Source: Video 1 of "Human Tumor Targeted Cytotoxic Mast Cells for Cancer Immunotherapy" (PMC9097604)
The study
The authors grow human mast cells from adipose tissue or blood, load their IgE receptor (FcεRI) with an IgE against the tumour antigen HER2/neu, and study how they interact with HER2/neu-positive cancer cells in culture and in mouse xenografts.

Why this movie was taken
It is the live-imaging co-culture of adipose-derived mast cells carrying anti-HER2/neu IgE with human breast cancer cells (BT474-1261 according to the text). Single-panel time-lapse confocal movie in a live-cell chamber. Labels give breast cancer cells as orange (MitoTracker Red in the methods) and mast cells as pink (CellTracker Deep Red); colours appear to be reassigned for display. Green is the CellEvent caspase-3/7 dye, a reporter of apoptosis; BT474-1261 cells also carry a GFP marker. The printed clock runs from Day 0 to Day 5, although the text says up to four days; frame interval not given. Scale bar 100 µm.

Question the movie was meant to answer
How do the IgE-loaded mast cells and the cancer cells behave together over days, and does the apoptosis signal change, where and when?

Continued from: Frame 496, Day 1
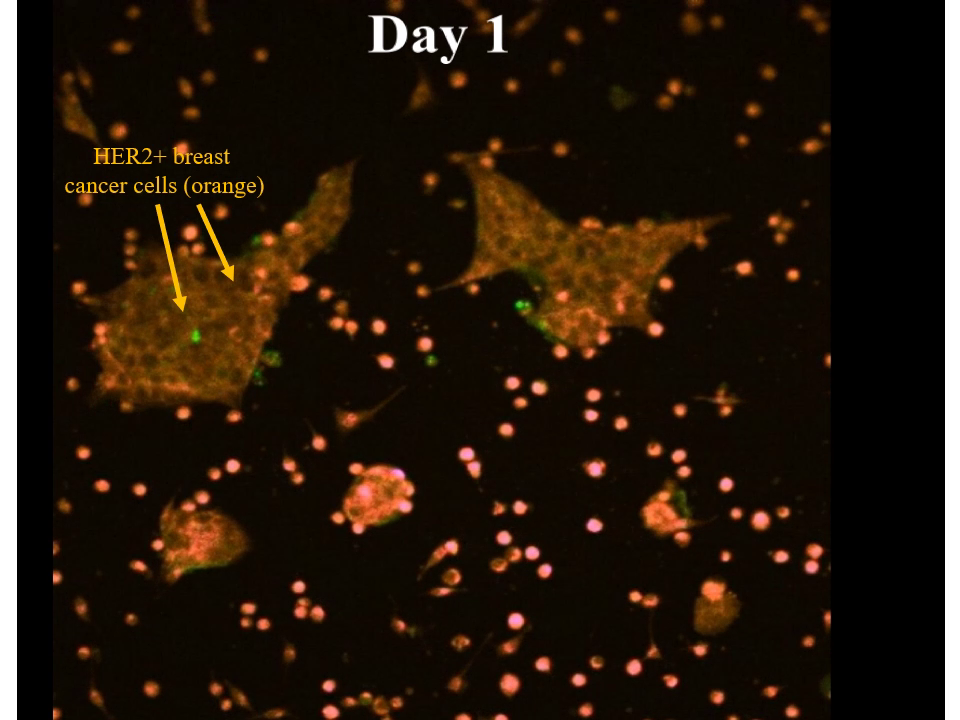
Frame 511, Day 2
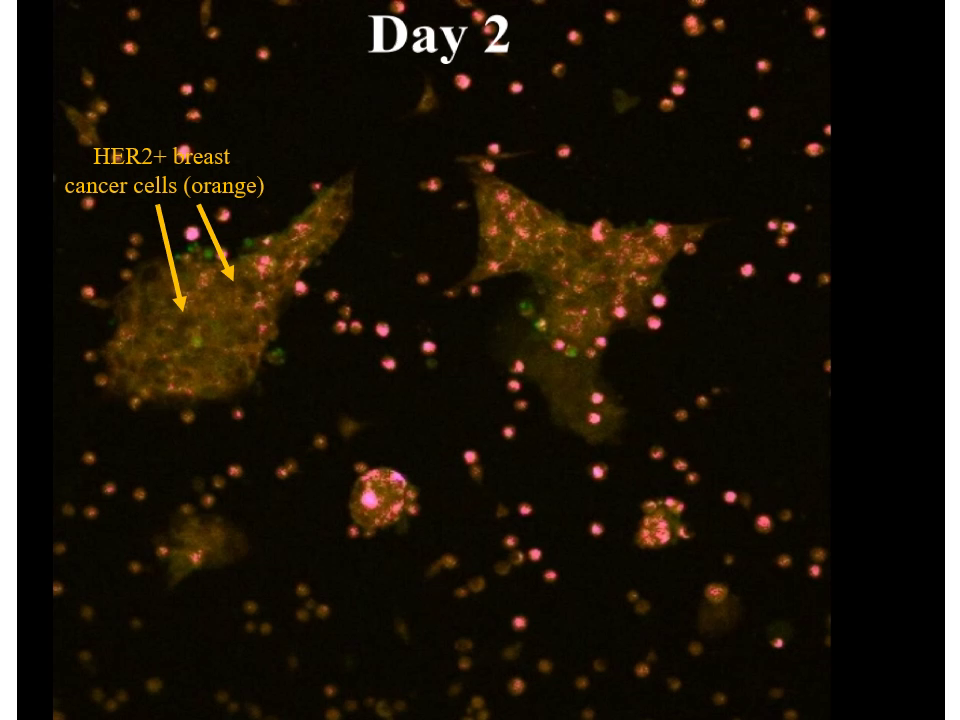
The main tumour islands keep their overall form across the recording gap, but a broad, dim veil now lies below the right-hand large island's notch, the site of the earlier caspase-3/7 pair. It is roughly 180 µm long and shows no nuclei or cell borders, while the round mast cells overlapping it stay sharp and nearly where they were. Epithelial crawling over that distance is unlikely when everything around it has hardly moved, so detached, floating tissue or matrix out of focus is likelier, though thin spread cells are not excluded. Its overlap with mast cells therefore does not show new contact. The largest island rounds off its lower corners.

Apoptosis has not spread. The caspase spot inside the largest island dims to a faint patch, but the whole image is dimmer, so it need not be lost; weak clumps persist or appear along the margins and at the notch. The ragged small island stays lumpy, with round labelled cells along its top and a green-channel patch on its flank, which supports local breakdown there.

Mast cell label becomes punctate within islands, suggesting vesicular uptake, though spillover remains possible. MitoTracker dims abruptly, most strongly among lower cells, so focus or gain is likelier than mitochondrial failure.

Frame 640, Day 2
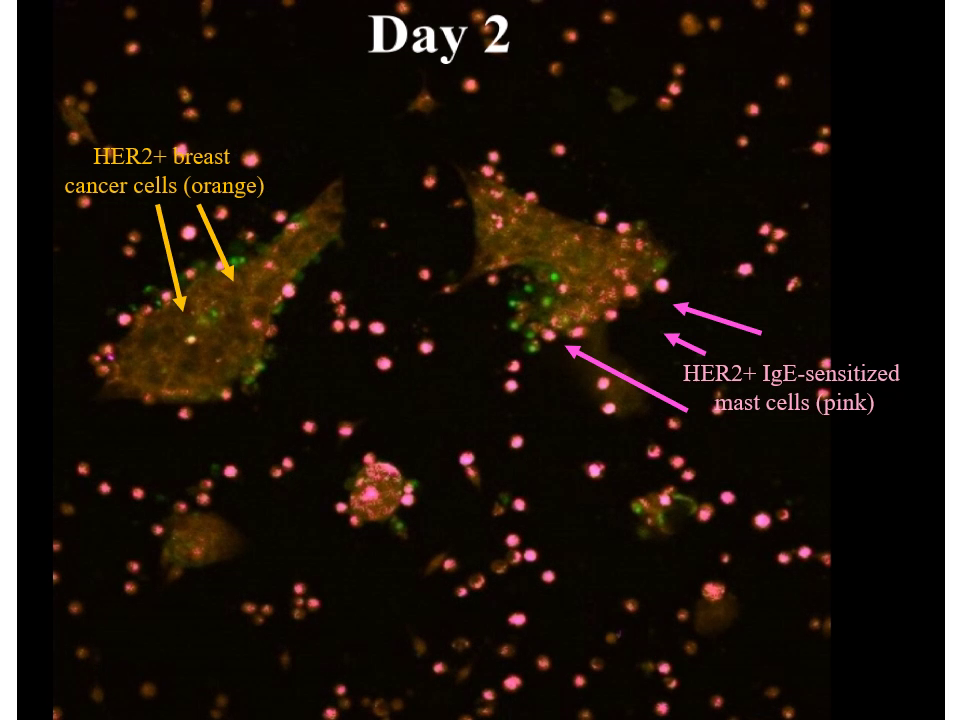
The cancer islands now show apoptosis at many more edge sites, while their interiors largely hold. At the right-hand large island's notch, a few caspase-3/7 spots grow into a cluster of about ten compact, roughly nucleus-sized signals. More line the largest island's margins, and a compact spot brightens and persists inside it. CellEvent bound to condensing nuclei fits this pattern, though some rim cells could be dying mast cells.

The compact small island on the right comes apart into rounded cells. Its curved green-channel strands look more like GFP-bearing remnants than nuclei.

The islands also lose ground. The right-hand large island's pointed corner snaps back early on, when the cell at its tip lets go and rounds up, and the largest island gives up roughly an eighth of its footprint, mainly at its upper left side, while little of its rim carries caspase signal. Contraction or adhesion loss can therefore precede detectable apoptosis here. The dim veil below the right-hand island loses half its area almost at once, too fast for retracting epithelium.

The authors' arrows support identifying the round margin cells as mast cells. They sit beside several dying areas, so contact or secreted TNF could contribute, but most free mast cells scarcely move. One small labelled cell in the gap becomes a green-positive sphere and then collapses to a speck, so death is not limited to islands. Without an IgE control the cause remains open.

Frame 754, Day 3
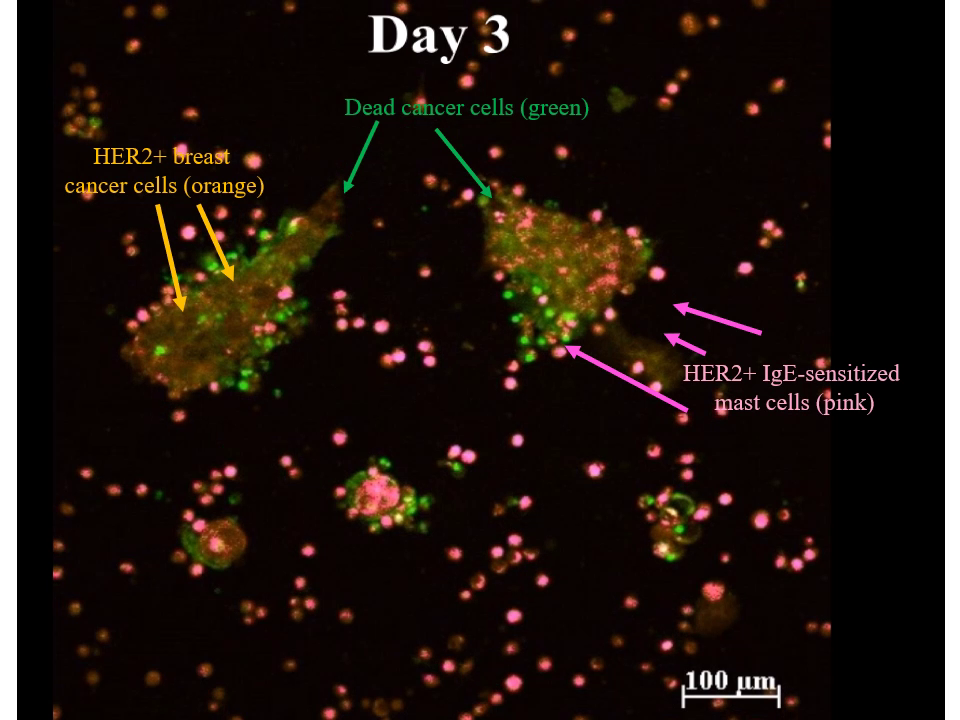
Apoptosis is now spreading along the tumour islands' margins while adhesion fails. Compact caspase-3/7 signals multiply along both long edges of the largest island, whose rim goes from under 2% to about 15% positive by area, and fill in the notch cluster on its neighbour. The middle small island gains them along one side, where rounded cells bulge outward like cells being shed. The largest island's interior remains cohesive but not untouched: a few compact signals appear near its centre and later one near its lower left end, while the older bright spot is lost late on. The broader green-channel haze could be GFP.

The right-hand large island quickly retracts its trailing arm, and the largest pulls in its lower left end, probably because dying rim cells release their grip and cortical tension takes over. The left small island rounds up more gradually and ends with a crescent of green-channel signal, either dying cells or a GFP-bearing rim.

Round mast cells remain at many dying edges without obvious mass recruitment. The authors label the signal as dead cancer cells, and its rim position fits, but some dying mast cells cannot be excluded, nor IgE dependence shown.

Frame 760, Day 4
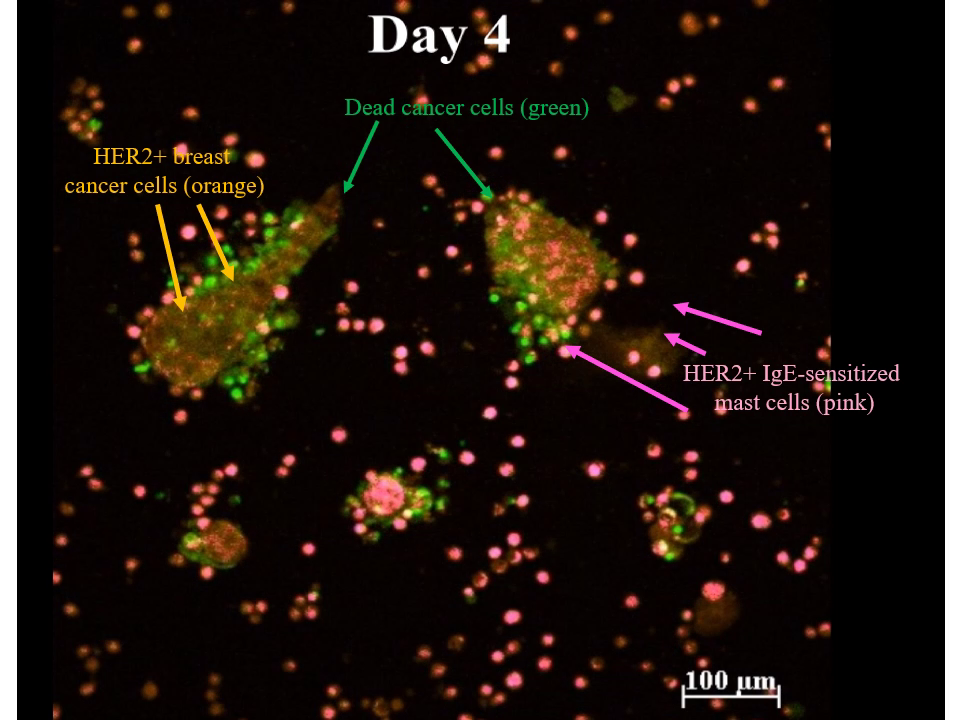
The two large tumour islands now change in different ways. The right-hand one contracts: it pulls in its outer corner and becomes a narrower, rounder mass with about a seventh less footprint. Weakened rim adhesion would let actomyosin tension draw the surviving sheet inward, and lost cells may add to the shrinkage. The largest island withdraws its lower left end but keeps its total footprint, and apoptosis gains there instead: its caspase-3/7-positive area grows by about half, mainly along the upper arm. Free mast cells keep the same brightness across the gap, so a change of gain is unlikely to explain this.

The notch's caspase-3/7 cluster keeps nearly the same compact spots, so dying cells stay attached there. A broader green-channel haze on the right-hand island's inner flank is not clearly nuclear and could be GFP in thicker, contracted tissue. The left small island keeps its overall size while its crescent breaks into lumps, which favours dying rim cells.

Some mast cells stay put as the retreating edge leaves them behind, while one follows it. Another probably moves about 30 µm toward the middle small island, and a few appear in the gap, but mass recruitment is still not visible.

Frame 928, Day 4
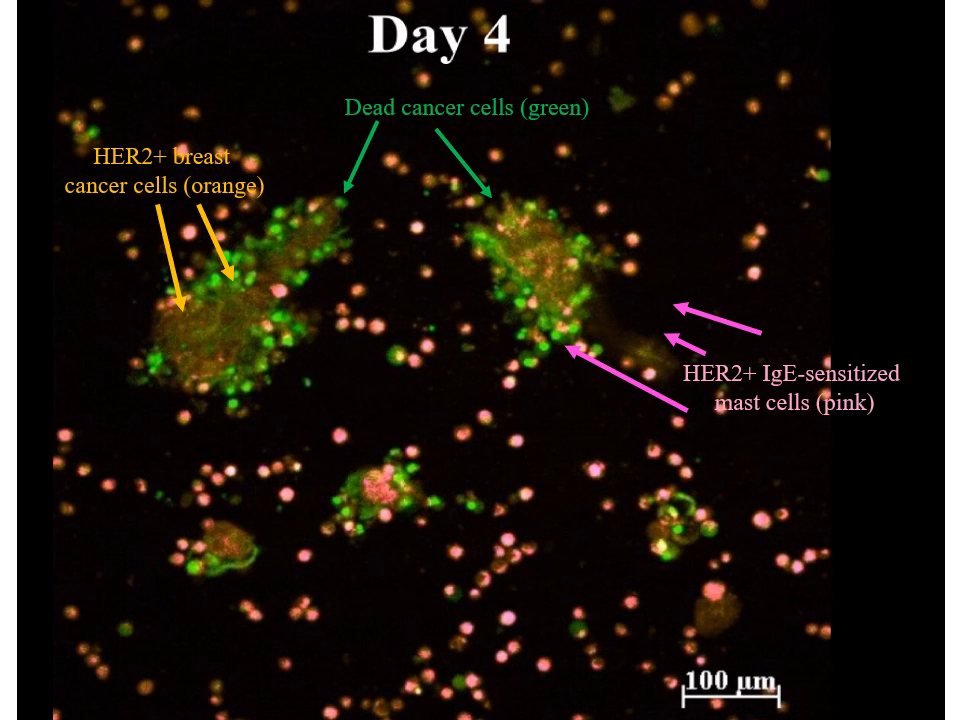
Apoptosis and contraction now advance together, and caspase signal reaches margins that had been quieter. Compact caspase-3/7 signals progressively line the largest island's upper arm out to its tip, while the right-hand large island acquires them along both flanks as it narrows, losing about a quarter of its footprint. The middle small island's surviving core shrinks within a loosening rim of dying cells, and one small caspase-positive group lies separated from it, as shed cells would. Large interiors still hold together, perhaps because rim cells are more exposed to mast cells and their secreted mediators, or because dying cells are extruded outward.

Death is not confined to cancer cells: in the gap, a round mast-labelled cell grows a green-positive bulge over a few images until it is a sphere about 20 µm across, with its label pushed to one side, and several other scattered cells become positive. Growth in place from a small bud makes mast cell apoptosis, with late swelling, likelier than adhering or engulfed tumour debris. Culture stress may therefore contribute alongside any killing by mast cells. Mast cell label fades across free cells and islands together, suggesting dye loss or bleaching rather than exit; no mass recruitment is visible.

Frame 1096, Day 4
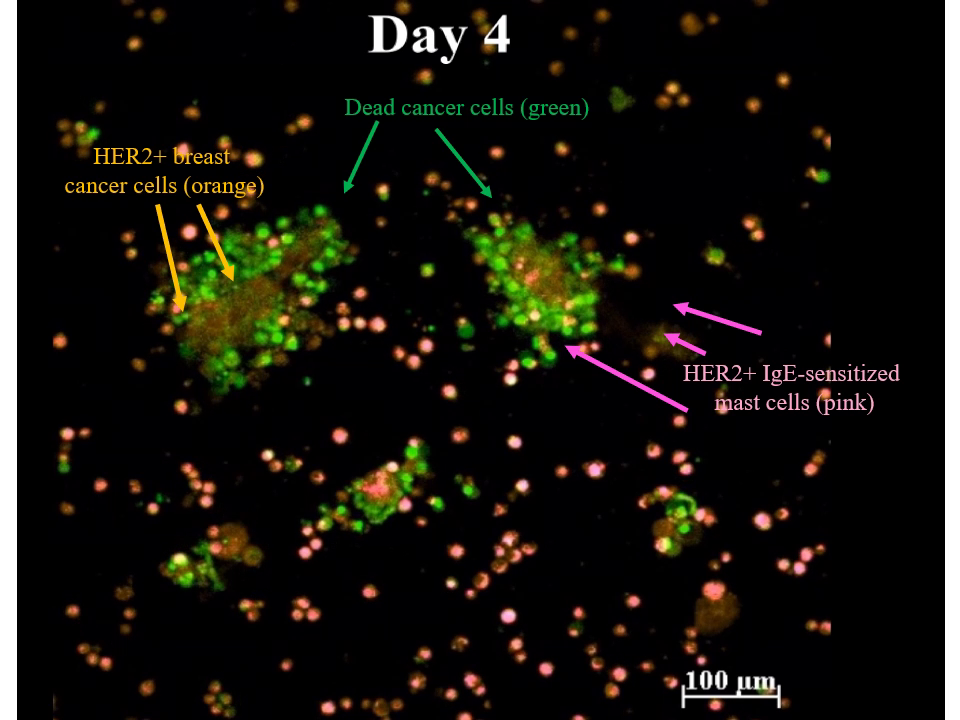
The tumour islands are now dying and coming apart as tissue. Caspase-3/7-positive round cells, previously concentrated along the largest island's long edges, now also line its left side and thicken its rim, while the MitoTracker-bearing interior narrows to a dim strip and green-channel signal there becomes as extensive as at the rim. Its neighbour draws in a little further as a compact mass studded with such cells. Rim cells probably round up and lose junctions as caspases cleave adhesion and cytoskeletal proteins, exposing the next layer to the same fate.

The left small island first loses most of its crescent, then about three-quarters of the way through splits abruptly into a caspase-positive cluster and a rounded, MitoTracker-retaining part. The middle one stretches into a ragged streak around its remaining core, so cohesion is failing there too.

The swollen, mast-labelled cell in the gap abruptly loses its green-positive sphere, leaving only a small, dim labelled remnant. Growth in place followed by sudden emptying fits a mast cell that swelled and ruptured, as in secondary necrosis after apoptosis. Other scattered labelled cells carry similar spheres, at least one of them without shrinking, so attached debris may explain some. Most free mast cells stay put, leaving secreted mediators, local contact or culture stress as candidate causes of tumour death.

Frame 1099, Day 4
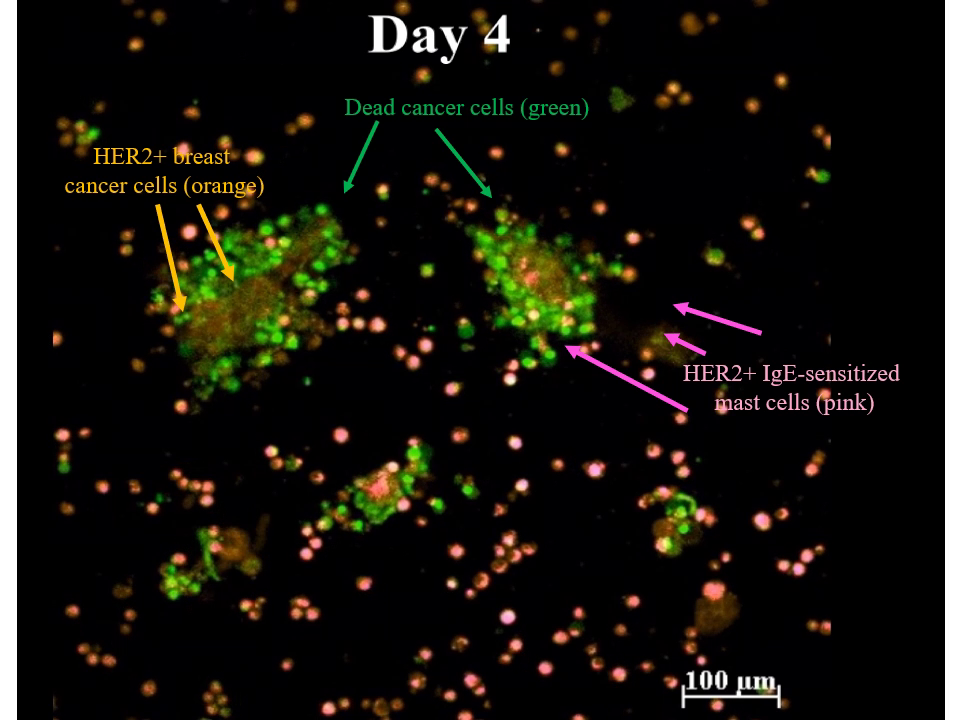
The tumour islands hold at an advanced stage of breakdown, and the main change is in the left small island, whose two parts move further apart. Its caspase-3/7-positive cluster pulls away from the MitoTracker-retaining part, leaving a thin, curved green-channel strand beside the latter. The strand is too long and narrow for one condensed nucleus, so it is more likely a stretched GFP-bearing remnant, although CellEvent bound to spilled DNA is possible. The MitoTracker-bearing part stays rounded and puts out, or is joined by, a dim finger about 30 µm long. This could be a surviving cell spreading into the freed space, but retained dye does not prove viability.

Two round, probable mast cells remain at the boundary between the separating parts, a plausible but unproven place for local killing. Elsewhere, a few rim cells loosen from the largest island's lower edge, while the middle island keeps its labelled core and caspase-positive rim. Most free mast cells barely move, so this fragmentation needs no new mast cell recruitment.

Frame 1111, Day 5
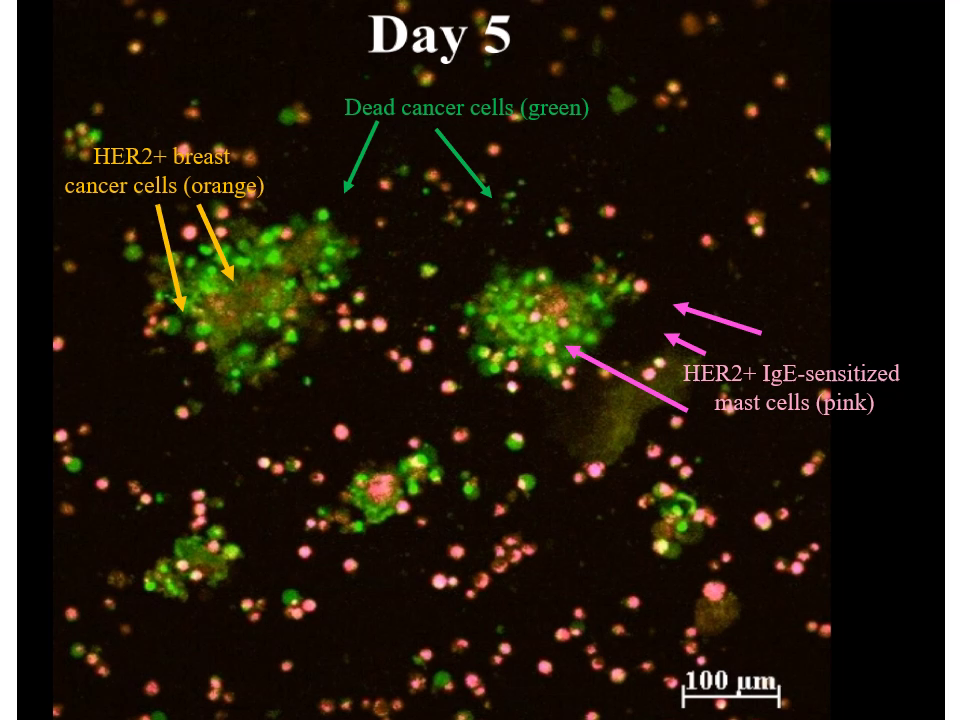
The tumour islands are now collapsing into mostly caspase-positive remnants. Early in the interval the right-hand large island abruptly loses its elongated upper part and becomes a compact mass, leaving small specks behind, as failing rim adhesion under residual tension would. In the same step the dim veil, until now a small patch beside this island, shifts below it and becomes a broad sheet of about 5,000 µm². So sudden a change fits loose, out-of-focus tissue or matrix pulled or released with the island better than cells spreading.

The two parts of the left small island come together again: the strand persists at first, then they merge into one clump with green-channel signal across most of it, so its MitoTracker-bearing part probably was not safely surviving. The largest island's dim interior gains signal late, but background also rises then, so part of this may be display gain.

At least three round mast-labelled cells, two of them in the gap, appear late with green-positive spheres about 18–20 µm across and, in the gap pair, their label squeezed into a cap. Dying, swelling mast cells are the likeliest reading, with adherent debris or shed tumour cells as alternatives. Most mast cells barely move, and the middle island keeps its labelled core, so whether IgE drives the tumour death remains unproven.

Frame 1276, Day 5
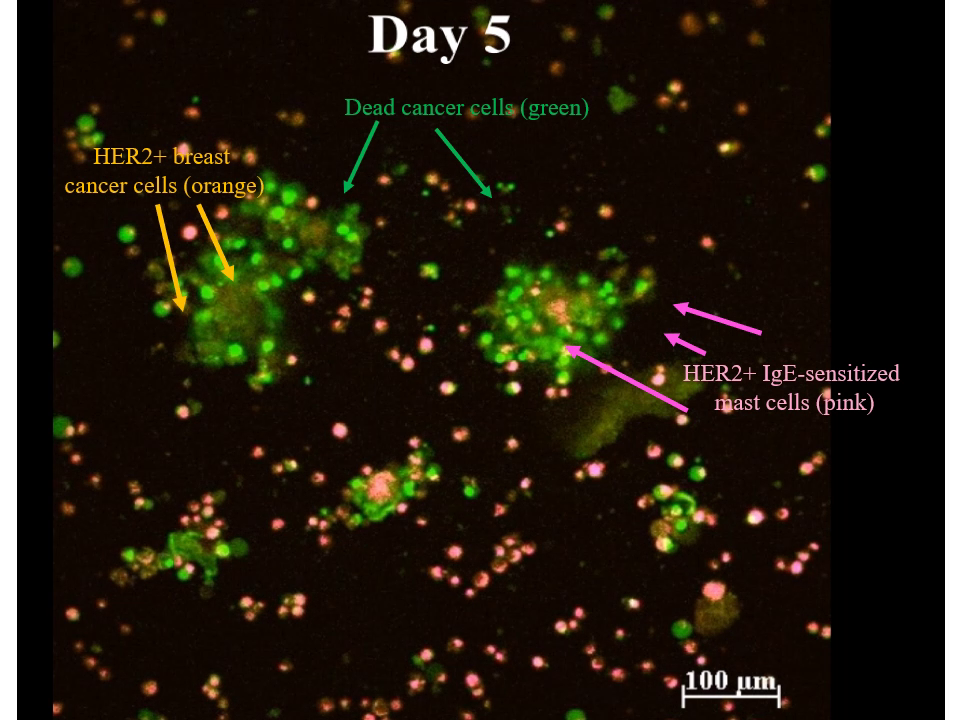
The largest tumour island is now breaking into two lobes, so tissue cohesion is failing through its interior and not only at its rim. A waist forms quite abruptly about halfway through the interval, and the upper lobe then shifts away from the lower one until only a narrow bridge, largely of caspase-3/7-positive cells, joins them. Each lobe rounds around its own dim MitoTracker core, as residual tension would do once dying cells stop transmitting force between them. The lower core then fades, through lost mitochondrial potential or a focus change.

Mast-labelled cells among the free population are dying too. At least five in turn carry a green-positive sphere about 18–24 µm across with the label pressed into a cap, then lose it abruptly and remain as small, dim labelled bodies. Two of them swell from ordinary-looking round cells within the interval. Swelling and sudden loss of the freed dye fit secondary necrosis after caspase activation, better than tumour cells briefly attaching. The left small island shrinks to a ragged remnant with curved strands, confirming its decline.

The middle island and right-hand mass largely hold their form. The dim sheet below the mass reshapes without nuclear caspase signal, so it could contain living cells or be drifting tissue. Most mast cells still barely move, so late fragmentation shows no sign of fresh recruitment.

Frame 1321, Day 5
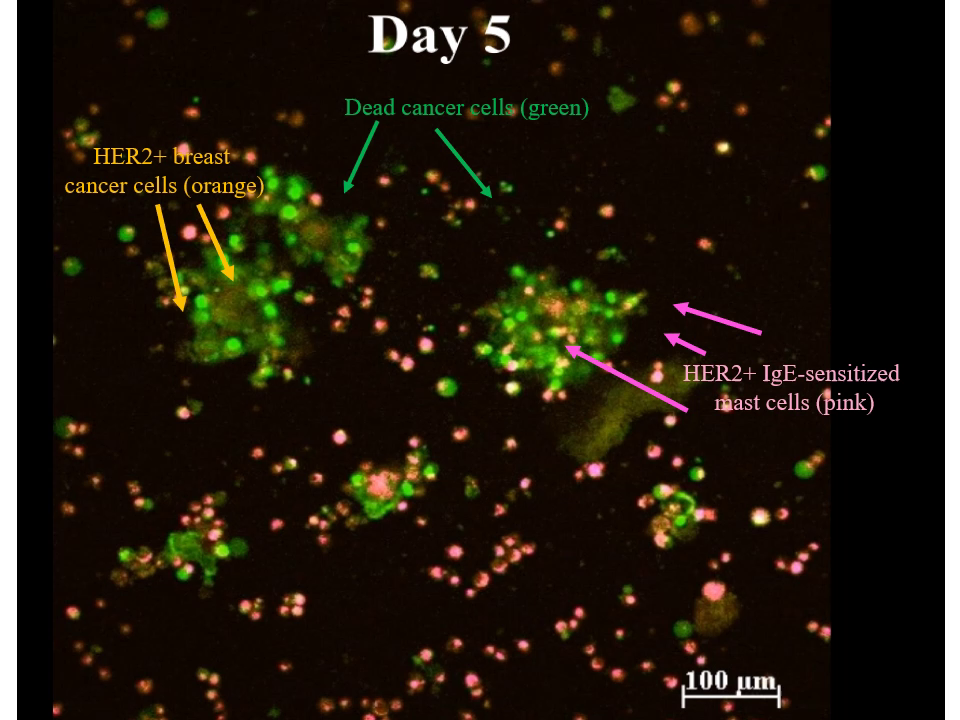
The tumour islands are now mostly remnants in late apoptosis, and compact caspase-3/7 signals are being lost as well as gained. The right-hand mass keeps its outline, but its distinct nuclear spots thin into diffuse signal and its labelled core grows patchier. Breakdown of nuclei, with leakage of dye-bound DNA, would do this. Pale spots carrying both labels appear in its lower half, either dying mast cells or tumour debris holding both dyes. A green-positive cell beside the middle island likewise dims to a ragged patch.

The clearest new event is in the gap: a round mast-labelled cell turns strongly green-positive midway through the interval, visibly enlarges where it sits and stays positive. Swelling with persistent signal fits a dying mast cell losing membrane integrity better than passing debris, so death in this culture is probably not confined to cancer cells, and culture stress remains a rival cause. The largest island's two lobes remain joined by their bridge, and most mast cells still barely move.

